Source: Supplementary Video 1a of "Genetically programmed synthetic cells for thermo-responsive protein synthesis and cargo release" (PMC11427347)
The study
The authors build non-living synthetic cells, which are giant lipid vesicles (POPC membrane) filled with a reconstituted E. coli-based cell-free protein expression mix (PURExpress) and plasmid DNA. They test RNA thermometers, mRNA hairpins that include the ribosome-binding site and are designed to make translation depend on temperature.

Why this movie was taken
To follow individual vesicles over time on a heating stage. The vesicles carry the gene for dasherGFP (dGFP), a soluble green fluorescent protein, under a T7 promoter and the thermometer RNAT3-1. Green is the dGFP fluorescence channel; no membrane dye is mentioned for this movie. For dGFP timelapses, biotin-labelled lipids and neutravidin-coated coverslips were used. The stage was switched on at t=0 and images were taken every 10 min for 2 h (13 frames). Single panel, scale bar 50 µm. Videos were made at 30 °C or 42 °C; the file has no temperature label, and this one is probably 42 °C, but that is not certain.

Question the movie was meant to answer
How does the green signal in the vesicles behave over 2 h at the set temperature, and is it alike in all vesicles?

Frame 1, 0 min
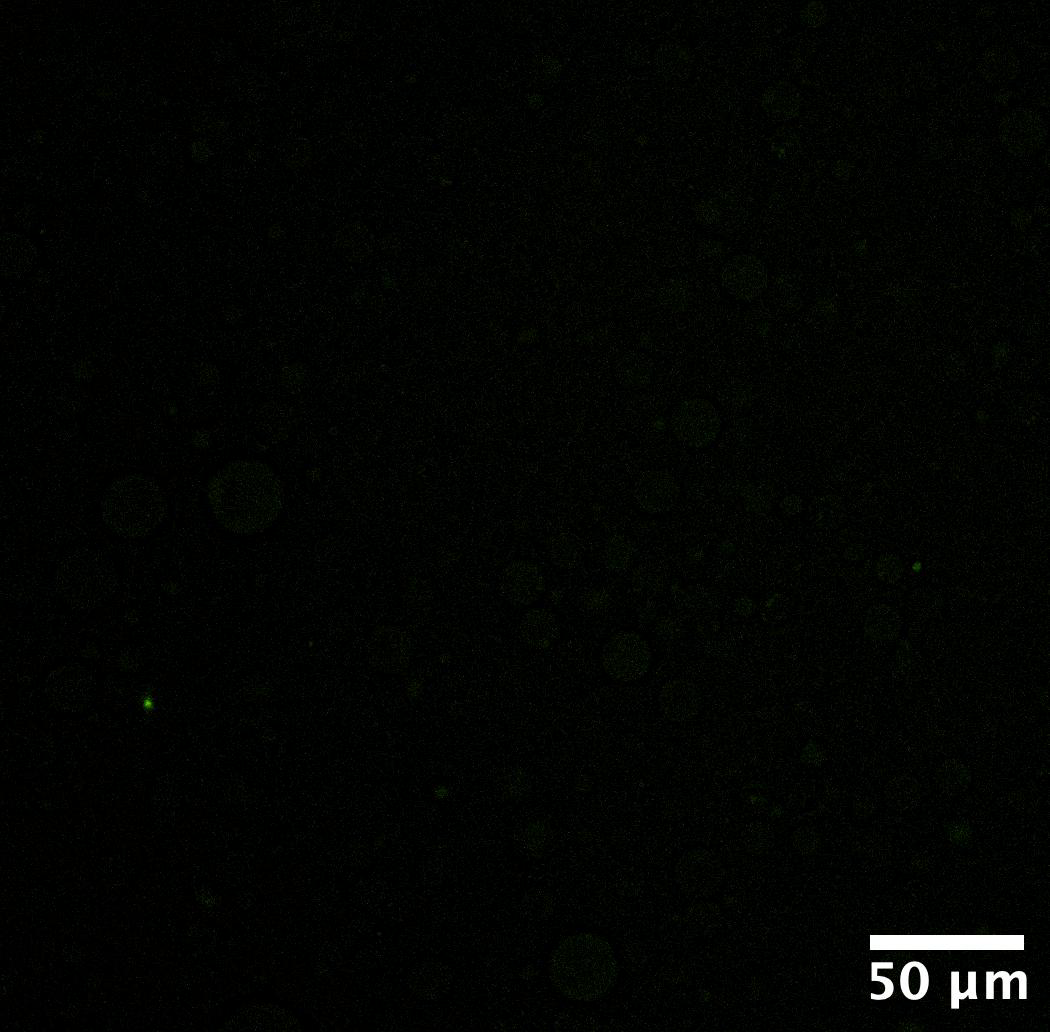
Each synthetic cell here is a POPC vesicle enclosing a PURExpress mix: T7 RNA polymerase, ribosomes, tRNAs, translation factors, an energy supply and plasmid DNA. The polymerase transcribes the dGFP gene, but the RNAT3-1 hairpin at the start of each mRNA is designed to pair with the ribosome-binding site and keep ribosomes off. Warming should melt the hairpin and let translation begin. Control therefore lies after transcription, so mRNA could already be accumulating, unseen, while dGFP stays low. Fluorescence reports only folded dGFP with a mature chromophore, so it will lag behind translation. The experiment asks whether heating releases this block, and whether vesicles that each received their own share of the machinery respond alike.

At the moment the stage is switched on, the synthetic cells hold little or no dGFP. The vesicles, from a few to about 25 µm across, show only as faint, evenly filled discs barely above their surroundings. That weak lumen signal could be slight leaky translation during preparation or autofluorescence of the encapsulated mix; one frame cannot separate them. The few bright specks are much smaller than most vesicles and are probably aggregates or lipid debris rather than early expressers.

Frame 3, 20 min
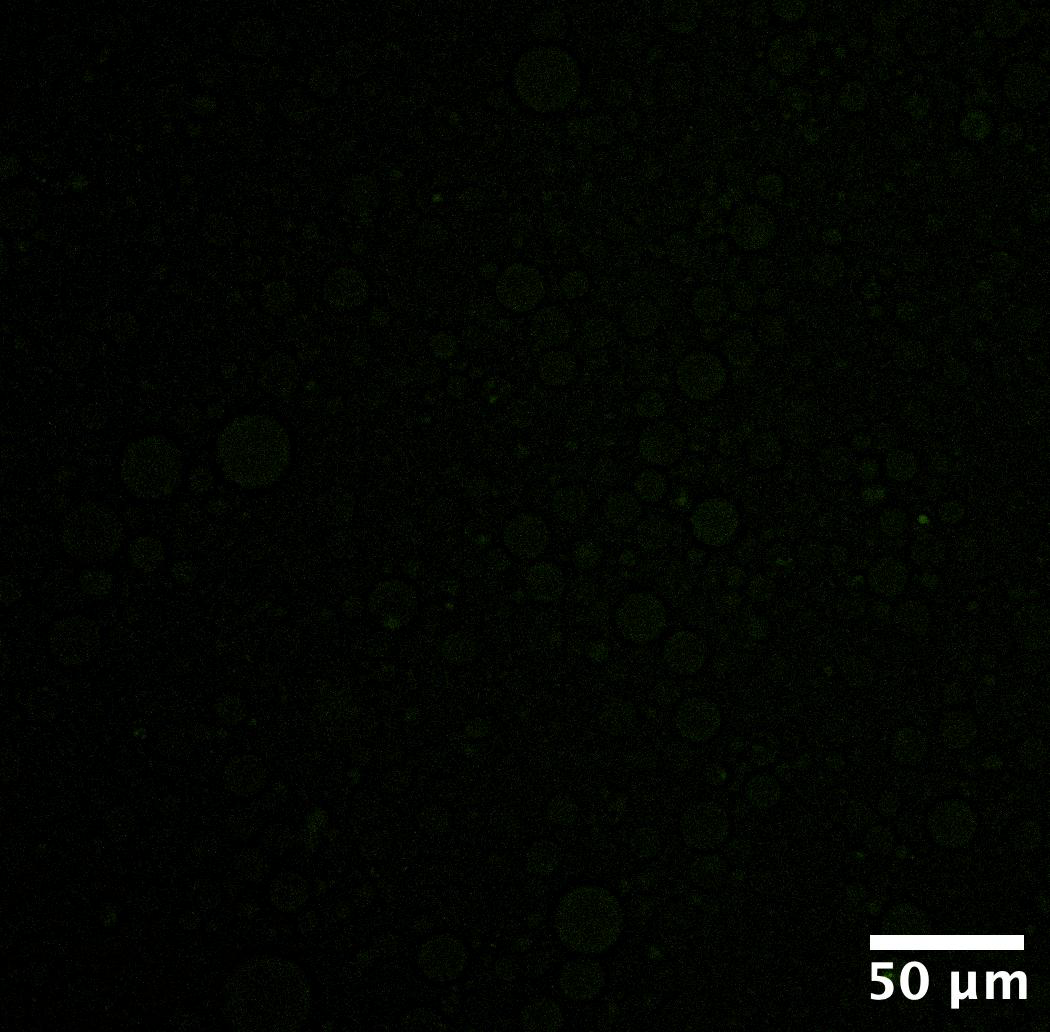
The synthetic cells are still in the lag phase, with at most a slight rise in dGFP after 20 min. More vesicles now stand out, partly because new ones have come to rest: a vesicle about 21 µm across, absent at the start, was in place by 10 min. Those recognisable from the start, such as the neighbouring pair of large ones, hardly change by 10 min and are slightly brighter by 20 min. The gain fits the first dGFP accumulating, but the sample moved by about 15 µm during the first 10 min, and the other large vesicles and the spaces between them brighten as well, so a focus change could contribute. It is not yet proof that the thermometer has opened.

A lag is expected even if it has: RNA hairpins melt within seconds or less once warm, so the delay more probably reflects stage warm-up, mRNA build-up, translation and chromophore maturation. The weak signal fills each lumen evenly, as a soluble protein would, and the large vesicles keep their size and round outline, so their membranes appear intact. No vesicle has pulled far ahead. One bright speck persists without growing, supporting debris over early expression.

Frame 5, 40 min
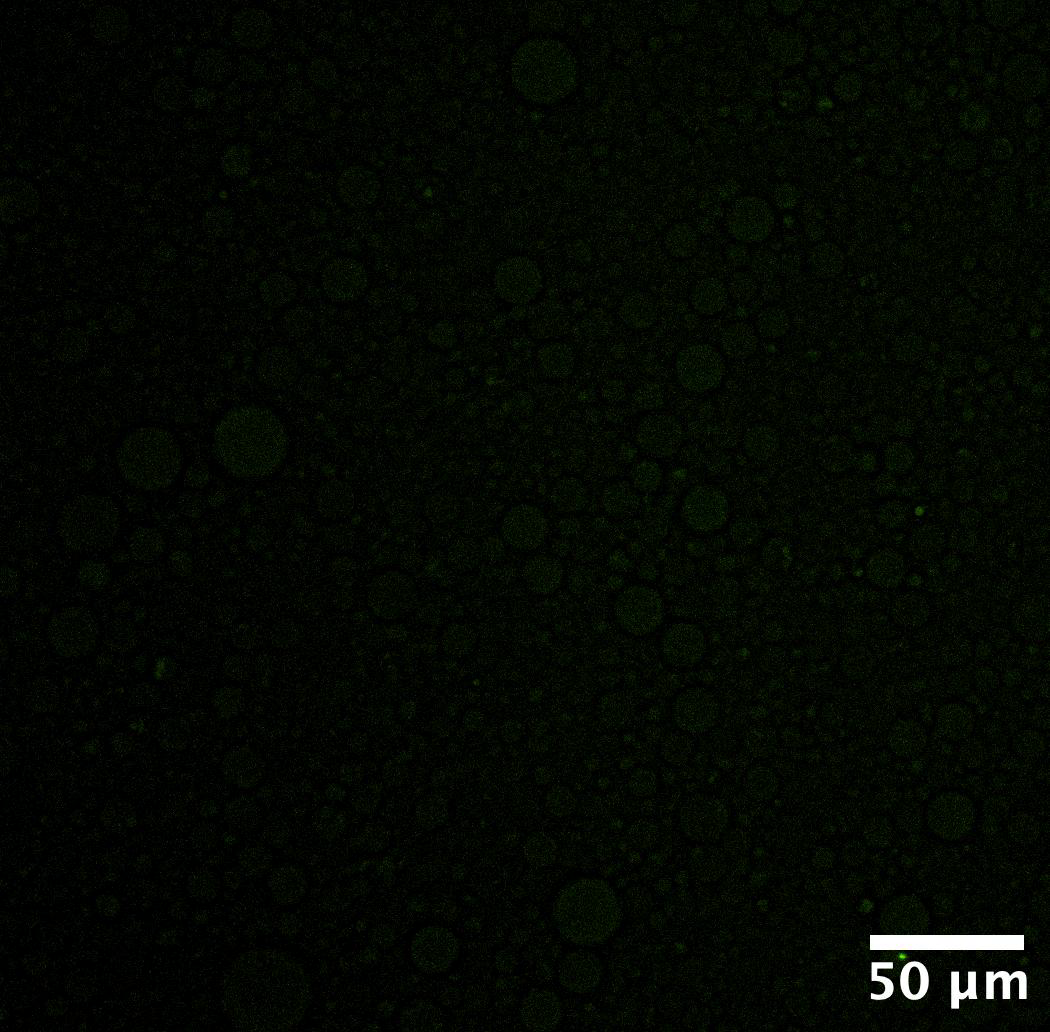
The synthetic cells have, at most, added a little more dGFP, with no steep rise after 40 min. The large vesicles that can be followed, whatever their starting brightness, have each gained by roughly the same factor since 10 min, about 1.6 to 2.3-fold, and the spaces between them have brightened too. A gain shared this widely could be slow synthesis everywhere, but settling of small vesicles or a focus change would also produce it.

That haze is probably not dGFP leaking out: large vesicles have darker rims around them, whereas free protein should reach right up to the membrane, though refraction at the vesicle edge could also darken it. Their sizes and outlines are unchanged, so nothing suggests bursting.

In the companion movie of the same design, the best vesicles brighten almost threefold between 20 and 40 min, against about 1.5-fold here. This movie is therefore probably the cooler, 30 °C one, with the RNAT3-1 hairpin mostly closed and only leaky translation, although neither file is labelled. Vesicles differ only modestly, and large ones may look brighter partly because they fill more of the optical section.

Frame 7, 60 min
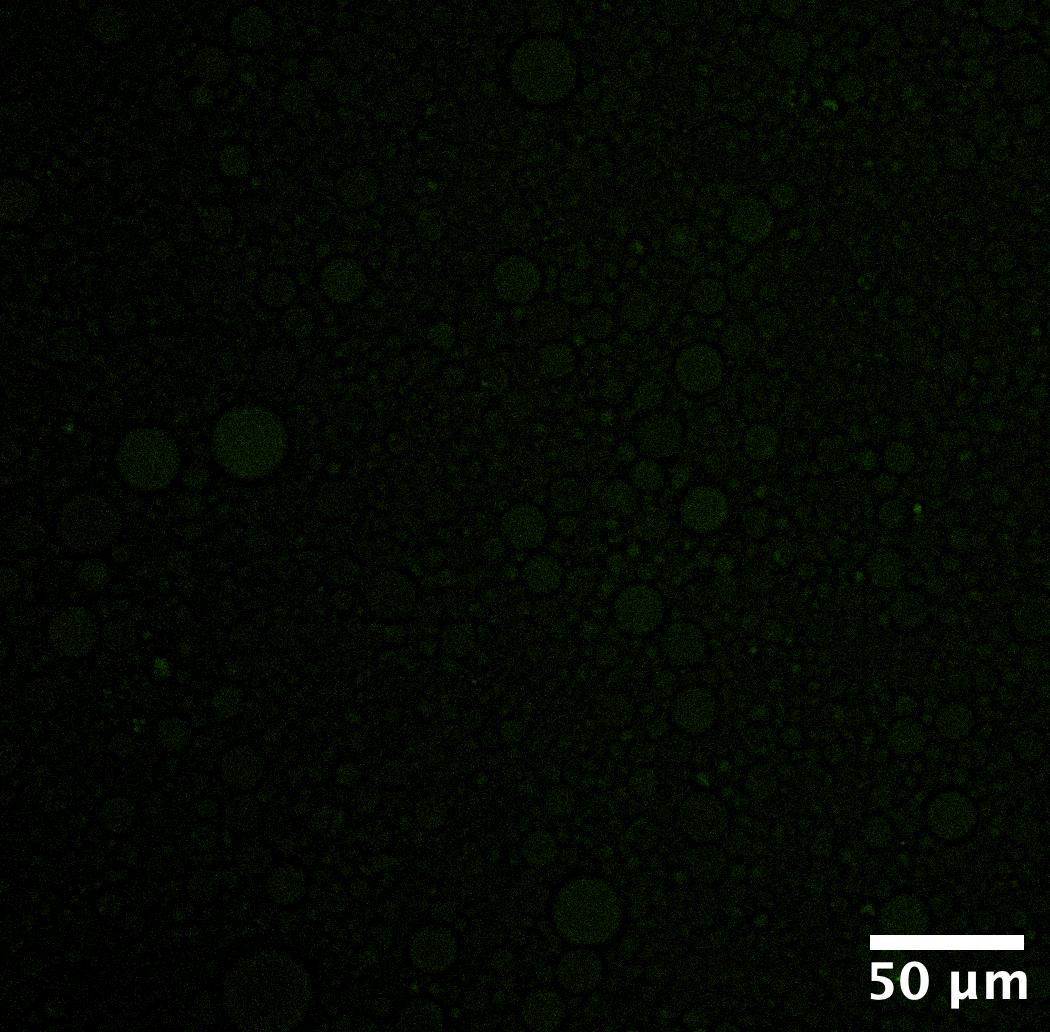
The synthetic cells are probably still making dGFP slowly, and their outputs are becoming easier to tell apart. Between 40 and 50 min they change little; between 50 and 60 min the pair brightens by about a third and several mid-sized vesicles gain as well, whereas the widest vesicle, the wide one beside the pair and a large one near the field edge gain less than a tenth. Because the gain is selective, a focus shift shared by all vesicles does not explain it. One mid-sized vesicle beside the pair, about 11 µm across, has gone altogether: its lumen drops to the level of its surroundings while a close neighbour holds its signal. So abrupt a loss, with no outline left, points to detachment or rupture rather than dGFP breakdown or slow leakage.

The widest vesicle, about 27 µm across, stays dimmer than smaller ones, so size alone does not set brightness, as I suggested it might. Unequal loading of plasmid, ribosomes or other factors during encapsulation is a likely cause, though focal height may contribute. A fully opened RNAT3-1 hairpin would be expected to give a stronger rise by an hour, unless the PURExpress machinery is itself limiting. The companion movie does rise much more by this time, which supports a mostly closed hairpin here.

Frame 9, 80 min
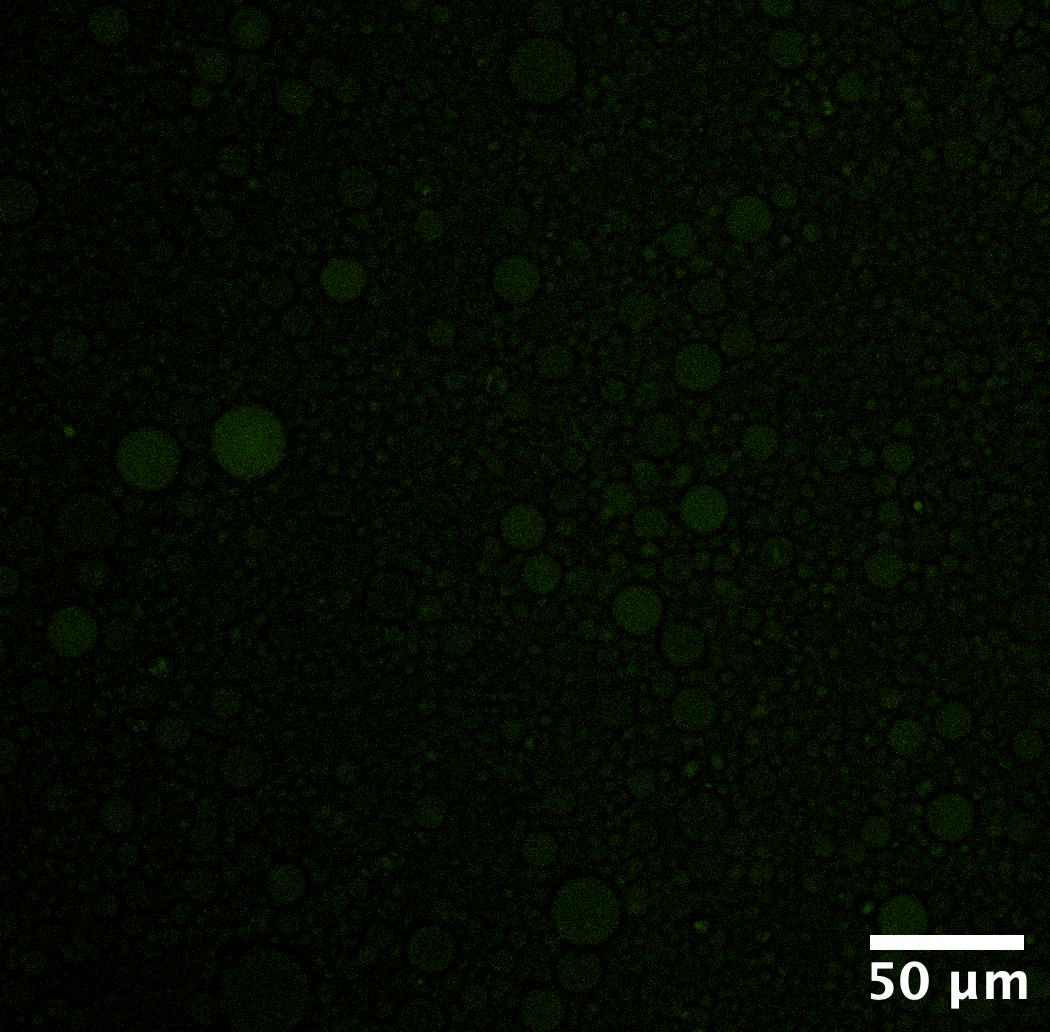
Some synthetic cells are now clearly accumulating dGFP while others stay almost dark. The larger of the neighbouring pair brightens at both 70 and 80 min, and its partner and a few mid-sized vesicles gain less. Meanwhile, the wide, dim vesicle just beside the pair and the widest one barely change. Because neighbours diverge, focus or illumination shifts alone are unlikely to explain the rise, so the case for real synthesis is stronger than at 60 min. The gain also shows that translation has not run out of energy or ribosomes in these vesicles, though it cannot separate an open RNAT3-1 hairpin from a leaky one.

Chance differences in plasmid number, part of my earlier explanation, probably matter little in large vesicles: at typical nanomolar DNA, one 20 µm across would hold thousands of copies. Dilution or loss of PURExpress components during encapsulation is more plausible. The bright vesicles keep even lumens, sharp edges and stable sizes, so they appear to retain dGFP.

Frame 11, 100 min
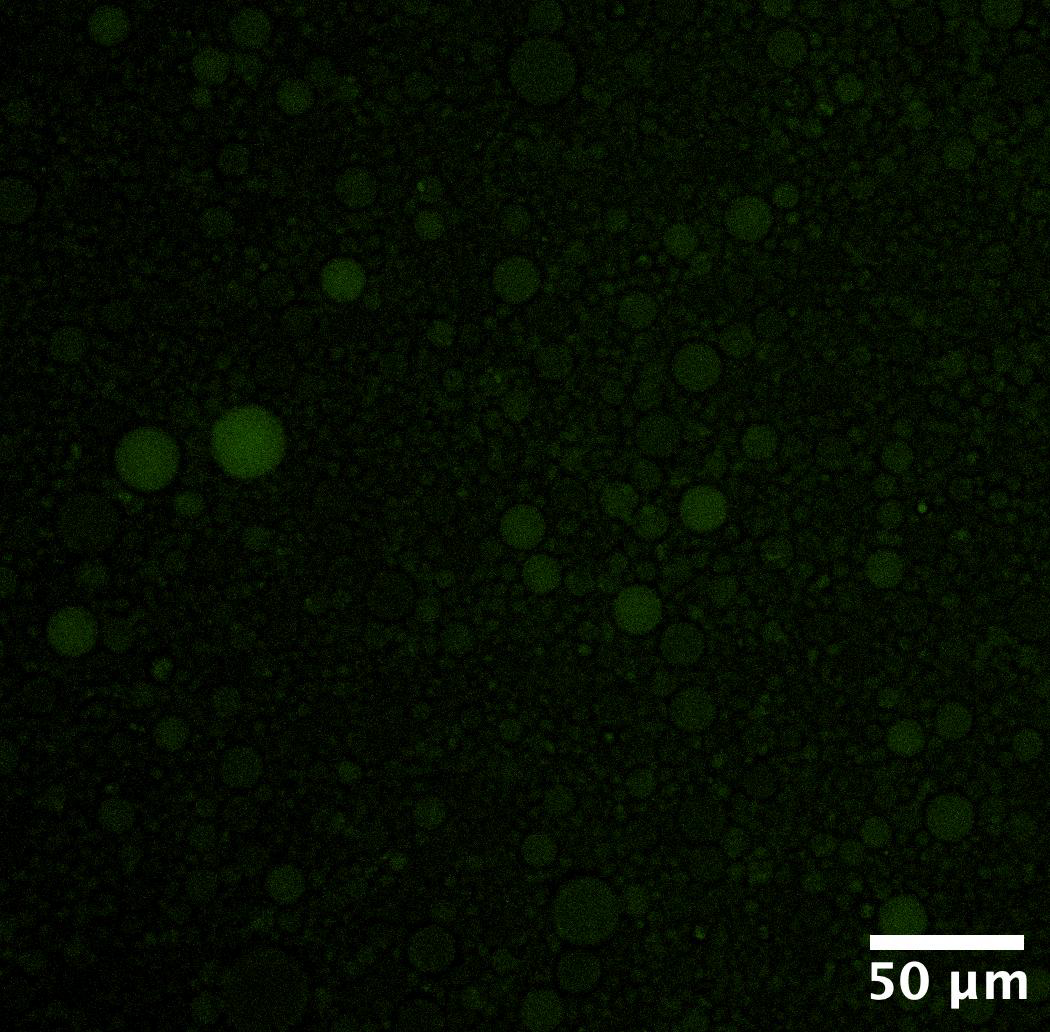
The productive synthetic cells are still making dGFP at 100 min, and the differences between vesicles are widening. The larger of the neighbouring pair brightens by similar amounts at 90 and 100 min, and so do its partner and several mid-sized vesicles, so this is steady synthesis rather than a burst in one step. The wide vesicle beside the pair and the widest one rise no more than their surroundings, so they act as internal controls against a general rise in illumination. Another mid-sized vesicle, about 11 µm across, disappears between 80 and 90 min, probably through detachment or rupture, while its neighbours keep their signal.

No plateau is visible, so the closed PURExpress supply is probably not exhausted in the bright vesicles, although maturation of dGFP made earlier could contribute. If mRNA builds up steadily, dGFP output can accelerate without any change in the hairpin. The slow course, compared with the strong early rise in the companion movie, fits leaky translation through a mostly closed RNAT3-1 hairpin, but this movie alone cannot separate that from poor machinery. The dim vesicles probably received weak or incomplete machinery. In other PURE-filled liposomes, expression varies widely even when each holds many DNA copies (PMC7455746).

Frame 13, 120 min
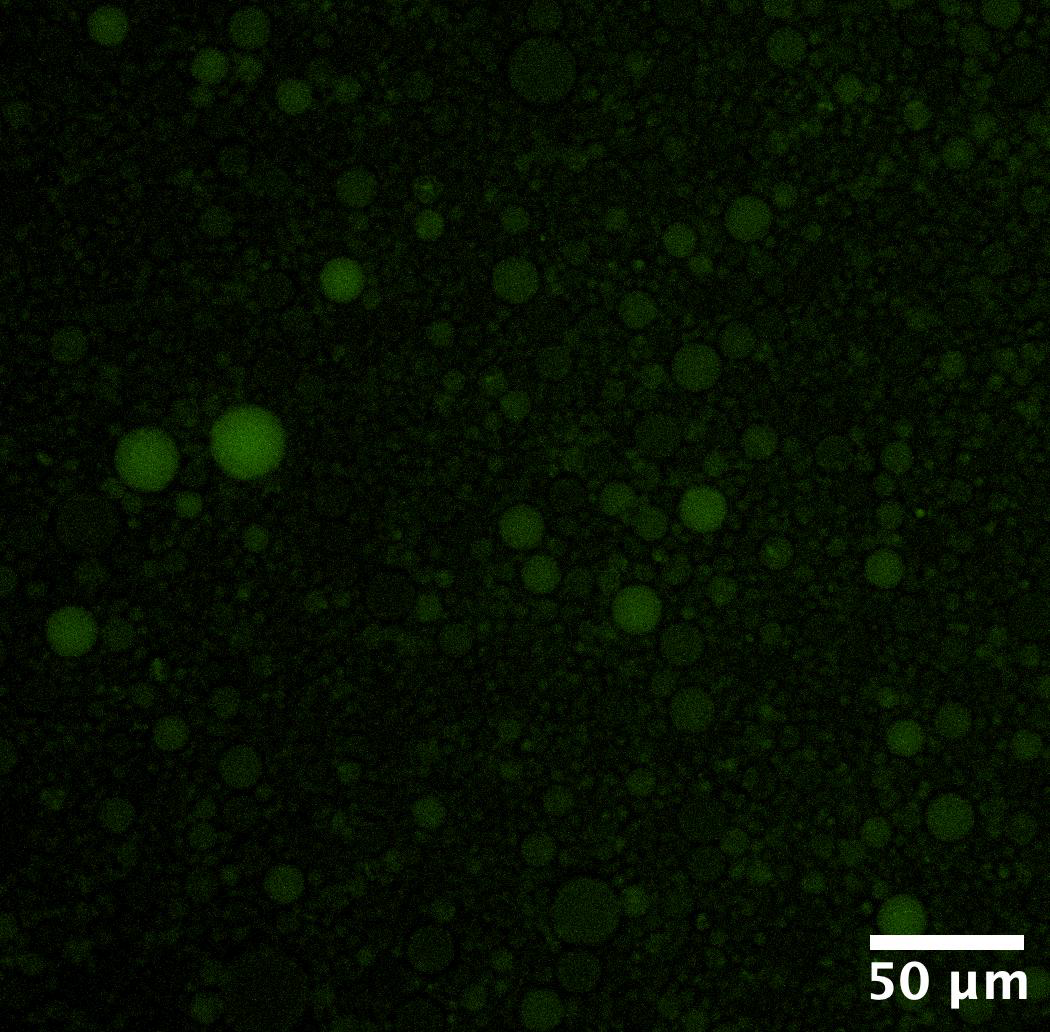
The productive synthetic cells are still accumulating dGFP after 2 h. The larger of the neighbouring pair, its partner and several mid-sized vesicles brighten by nearly equal amounts at 110 and 120 min, slightly more than at 100 min, so output is close to a constant rate. The wide vesicle beside the pair and the widest one remain nearly dark.

Over the whole movie, expression rises slowly after a lag, shows no plateau and differs greatly between vesicles. The shared heating sets one temperature for all of them, so the variation probably reflects their contents: similar-sized vesicles can have very different outputs, as expected from uneven PURExpress loading, dilution or loss of small molecules. Bright vesicles keep their outlines and signal, whereas one dim vesicle at the field edge vanished by 110 min, through detachment or rupture.

In the companion movie of the same design, the best vesicles brighten about 17-fold between 20 and 120 min and are slowing by the end; here they gain about 6-fold and have not slowed. This movie is thus probably the 30 °C one, in which the RNAT3-1 hairpin mostly holds and the slow rise is leaky translation. The temperatures are not labelled, so this is an inference, and a hairpin-free control is still needed.

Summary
Each synthetic cell encloses its own PURExpress supply and plasmid. T7 polymerase makes dGFP mRNA, the RNAT3-1 hairpin is designed to hide the ribosome-binding site until warmed, and fluorescence appears only after translation, folding and chromophore maturation. Vesicles hold little signal at 0 min. By 40 min all the large ones have gained by a similar, small factor, which settling or refocusing could explain. From 50 to 60 min the gain becomes selective: the neighbouring pair and several mid-sized vesicles pull ahead. Their output speeds up until about 90 min and then stays nearly constant to 120 min, with no plateau. Other vesicles stay weak, and at least three vanish abruptly, by 60, 90 and 110 min, through detachment or rupture. The lag probably combines stage warm-up, mRNA build-up and maturation. Bright vesicles keep even lumens and stable outlines, so they retain their soluble product. Because all share one temperature, the divergence probably comes from their contents, such as unequal machinery or loss of small molecules.

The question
The signal rises slowly after a lag, becomes clear from about 70 to 80 min and is still rising at 120 min. It is not alike in all vesicles. Comparing 40 with 100 and 120 min shows this best: large vesicles that looked similar at 40 min end very different, and a bright vesicle can sit almost against a dim one. The movie answers both points clearly in qualitative terms, but partly in quantitative ones, because drift, settling and focus affect the early frames. It does not show that RNAT3-1 opened. The companion movie rises earlier and further: between 20 and 120 min its best vesicles brighten about 17-fold, against about 6-fold here. This movie is therefore probably the 30 °C one, and its slow rise is probably leaky translation through a mostly closed hairpin. Neither file is labelled and display settings may differ, so confirmed temperatures and a hairpin-free control are still needed.

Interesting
First, early signal predicts final output only partly. Among the larger vesicles, brightness at 40 min correlates moderately with that at 120 min (rank correlation about 0.5 to 0.6), whereas by 80 min it reaches about 0.9; size predicts little. Two large vesicles, near the top and bottom edges, are brighter than the pair's smaller member at 40 min but end at about a third of its signal, while some faint ones become bright. Early signal may be mostly autofluorescence or leaky product (moderate confidence). Plasmid-free vesicles would test this.

Second, some dim vesicles, including the widest, become hard to see by 100 to 120 min yet stay round. Their own signal does not fall; the surroundings brighten to meet it. Leakage is therefore not needed to explain them, though haze could mask a slow loss (moderate confidence). An inert co-encapsulated dye and z-stacks would test this, and would also show whether membrane damage explains failed expression.

Third, output accelerates between about 50 and 90 min, then holds steady. A growing mRNA pool whose translation becomes limited by ribosomes, or slow chromophore maturation, could explain this (low confidence). An mRNA aptamer reporter, a translation inhibitor added before encapsulation and longer imaging could help separate them.

